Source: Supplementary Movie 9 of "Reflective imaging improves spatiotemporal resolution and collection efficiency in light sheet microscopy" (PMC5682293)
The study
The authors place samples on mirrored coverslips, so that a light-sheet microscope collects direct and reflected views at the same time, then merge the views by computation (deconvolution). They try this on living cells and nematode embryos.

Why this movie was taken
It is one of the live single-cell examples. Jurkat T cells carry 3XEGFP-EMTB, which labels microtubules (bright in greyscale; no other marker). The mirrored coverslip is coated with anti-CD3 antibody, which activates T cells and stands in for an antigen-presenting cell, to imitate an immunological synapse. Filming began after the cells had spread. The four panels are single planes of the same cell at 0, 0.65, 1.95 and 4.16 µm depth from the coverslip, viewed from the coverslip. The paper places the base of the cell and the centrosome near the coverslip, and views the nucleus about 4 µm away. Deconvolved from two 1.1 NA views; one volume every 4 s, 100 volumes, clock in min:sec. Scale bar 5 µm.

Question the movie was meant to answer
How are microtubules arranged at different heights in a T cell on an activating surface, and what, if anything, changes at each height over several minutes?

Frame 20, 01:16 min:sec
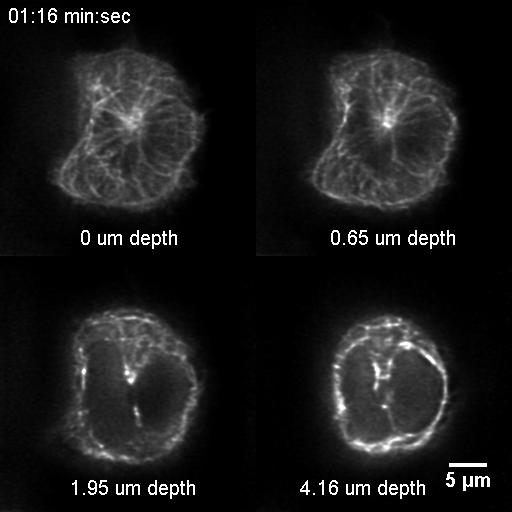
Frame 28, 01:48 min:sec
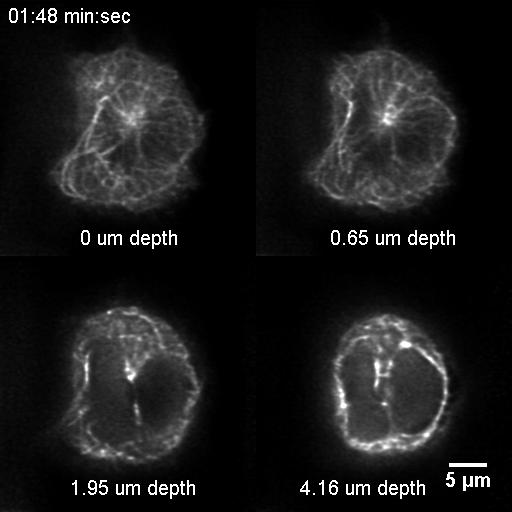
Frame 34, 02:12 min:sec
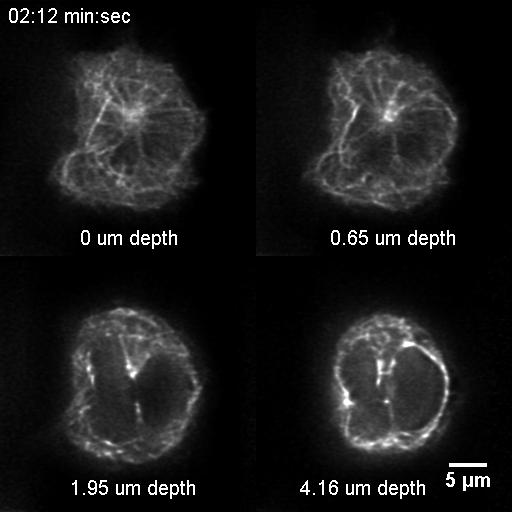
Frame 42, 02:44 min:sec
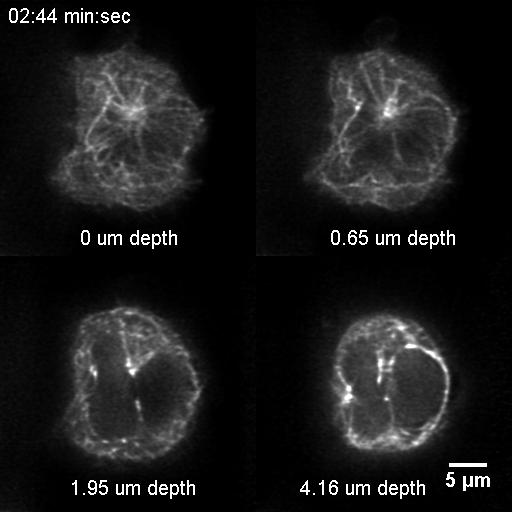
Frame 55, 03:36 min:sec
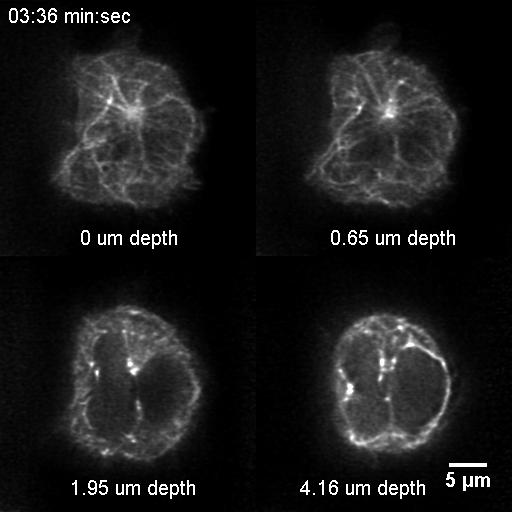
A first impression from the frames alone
The same part of the nucleus flattens twice under one microtubule bundle and rounds up both times. Seen: the shoulder bundle straightens and the edge beneath it becomes a facet, flattest near 01:32. The edge partly rounds up by about 02:12, flattens more weakly by 03:36 and is smoothly curved by 05:16. The outer shell stays rounded throughout, so the whole cell is not deforming. Inference: a bundle that tightens and slackens against an elastic nucleus would give repeated, reversible local deformation within about a minute in a cell that has already docked its centrosome. Rivals: the nucleus changes shape by itself and the bundle follows, unlabelled actin squeezes both, or the nucleus tilts through a fixed plane. The nuclear edge is also defined mainly by this bundle, so the two are not independent measurements.

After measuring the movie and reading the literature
T-cell nucleus edge dents once, then recovers
In one activated T cell, a microtubule-lined stretch of the nuclear edge moved inward by about 0.6 µm and came back within about two minutes, clearly once rather than twice, and this movie cannot show what moved it.

What moved this nuclear edge cannot be tested here: there is one cell, no nuclear-envelope or actin marker, and two relevant planes. What can be tested is whether the edge moved, and how often.

The nucleus of this Jurkat T cell is lobed, and its right lobe is outlined by bright microtubules. The first reader saw the upper-right edge flatten twice beneath a bundle and recover, and proposed a bundle that tightens and slackens. One of the two flattenings is clear.

Traced frame by frame, the shoulder moved inward from 5.21 to 4.66 µm from the lobe centre by frame 24 (01:32), with 0.03 µm noise, and returned by about frame 40. Its bow fell from 0.39 to 0.03 µm and recovered to 0.42 µm. The rest of the right edge moved about 0.1 µm, so drift cannot explain it. Kymographs show one smooth excursion, with a fainter outer strand left behind. Against the first reader, the outer cell edge was not wholly still: it moved in at -40 and -50 degrees.

Around 03:30-04:10 the outline became more angular, but about 1 µm nearer the apex, next to a sharper corner. Where the first dent was deepest there was no second inward move. The later radius dip, 0.08-0.16 µm, is matched at many other positions. 'The same part flattens twice' is not supported.

Did the nucleus move, or only the bundle? The strip left outside the bundle was brighter than the nucleus in 77 of 77 profiles, and 40 grey levels brighter than the mirrored position inside; a single-strand stretch gave 0.2. That fits cytoplasm replacing nucleus, though these profiles share one event and blur from the outer strand remains. Bundle and nuclear edge show no lag because both are read from one line. The 1.95 µm plane shows no matching excursion: the dent is confined in height, or the nucleus tilted.

The edge overshot its start by about 0.4 µm and stayed there, which simple slackening does not predict. I tested whether the right side bulged because the left was pushed in. It failed: both sides moved in during frames 1-24, and the right stayed out when the left retreated.

The source paper marks the left dent in Fig. 5a and proposes that microtubules and motors deform the nucleus. The right shoulder is visible there but unmarked. In other T cells, nuclear elongation on activation needed actin, not microtubules. What is left as new is a second, unmarked site in a cell already reported to show this.

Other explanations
1) Bundle tightens and slackens against an elastic nucleus (first reader): about 20%. For: the bundle is nearly straight at the minimum and lies on the dent. Against: 1 clear cycle, not 2; the edge overshoots its start by about 0.4 µm and stays there; no force or lag can be read.
2) Tilt or vertical shift of the nucleus or bundle through a fixed plane: about 25%. For: no matching move near frame 25 at 1.95 µm (-50, -40, -20 deg); the fold spot travels. Against: the right edge at 4.16 µm shifts only about 0.1 µm. Two planes cannot settle it.
3) Unlabelled actin or myosin squeezes both, about 25%. For: partial inward motion of the outer edge at -40 and -50 deg; actin-dependent T-cell nuclear elongation is published. Against: the outer edge at -60 deg stays put. Not visible here.
4) The nucleus changes shape by itself or as part of a wider rearrangement with the left dent, the bundle following: about 20%. For: left edge and fold spot also move during these minutes. Against: the specific left-push, right-bulge version failed in 2 of 4 phases.
5) Only a microtubule strand shifts and the nuclear edge does not: about 7%. Against: no nucleus-like dark strip outside the bundle, 77 of 77 profiles.
6) Imaging artefact, drift or focus: under 3%; local, smooth and far above noise.

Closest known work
Nearest: PMC5682293 (source, opened): same cell and the same idea, moving microtubules with a nuclear dent; it marks the left edge. Left as new: only a second, unmarked site in the same cell, with its size and time course.
PMC3532443 (opened): live T-cell nuclear shape change within hundreds of seconds of activation, 5 s frames; whole-nucleus elongation, blocked by latrunculin and not by nocodazole, which speaks against assuming microtubules are the cause.
PMC8863768 (opened): B-cell nucleus rotates and changes shape as the MTOC reaches the synapse; 2 min frames, no single-bundle dents in the passages read.
PMC6335264 (opened): microtubules deform neuronal nuclei, and nocodazole restores round nuclei; disease neurons, hours.
PMC8019731 (opened): neutrophil hypersegmentation needs microtubule dynamics and dynein and is reversible.
PMC516025 (opened): nocodazole prevents HL-60 nuclear lobulation; days.
PMC12101784 (opened): model of motors on microtubules extending the nucleus.
PMC4377574 (abstract only): actin-rich invadopodia indent the nucleus.

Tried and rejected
My own idea that the right rebound is a bulge from the left-edge push was tested with three row sets and two thresholds and dropped: left and right move together in frames 1-24, and the right stays out when the left retreats in 56-86. First polar trace used a wrong centre and was redone. Centrosome tracking at 0.65 µm jumped to other structures and was discarded, as was the maximum-based left-notch trace. The ridge-versus-inner-edge lag was rejected as causal evidence because both come from one line. Sagitta dips of 0.1-0.18 µm occur in many places, so the second event could not be called special. Literature searches for lymphocyte nuclear dents under microtubule bundles gave no closer match.

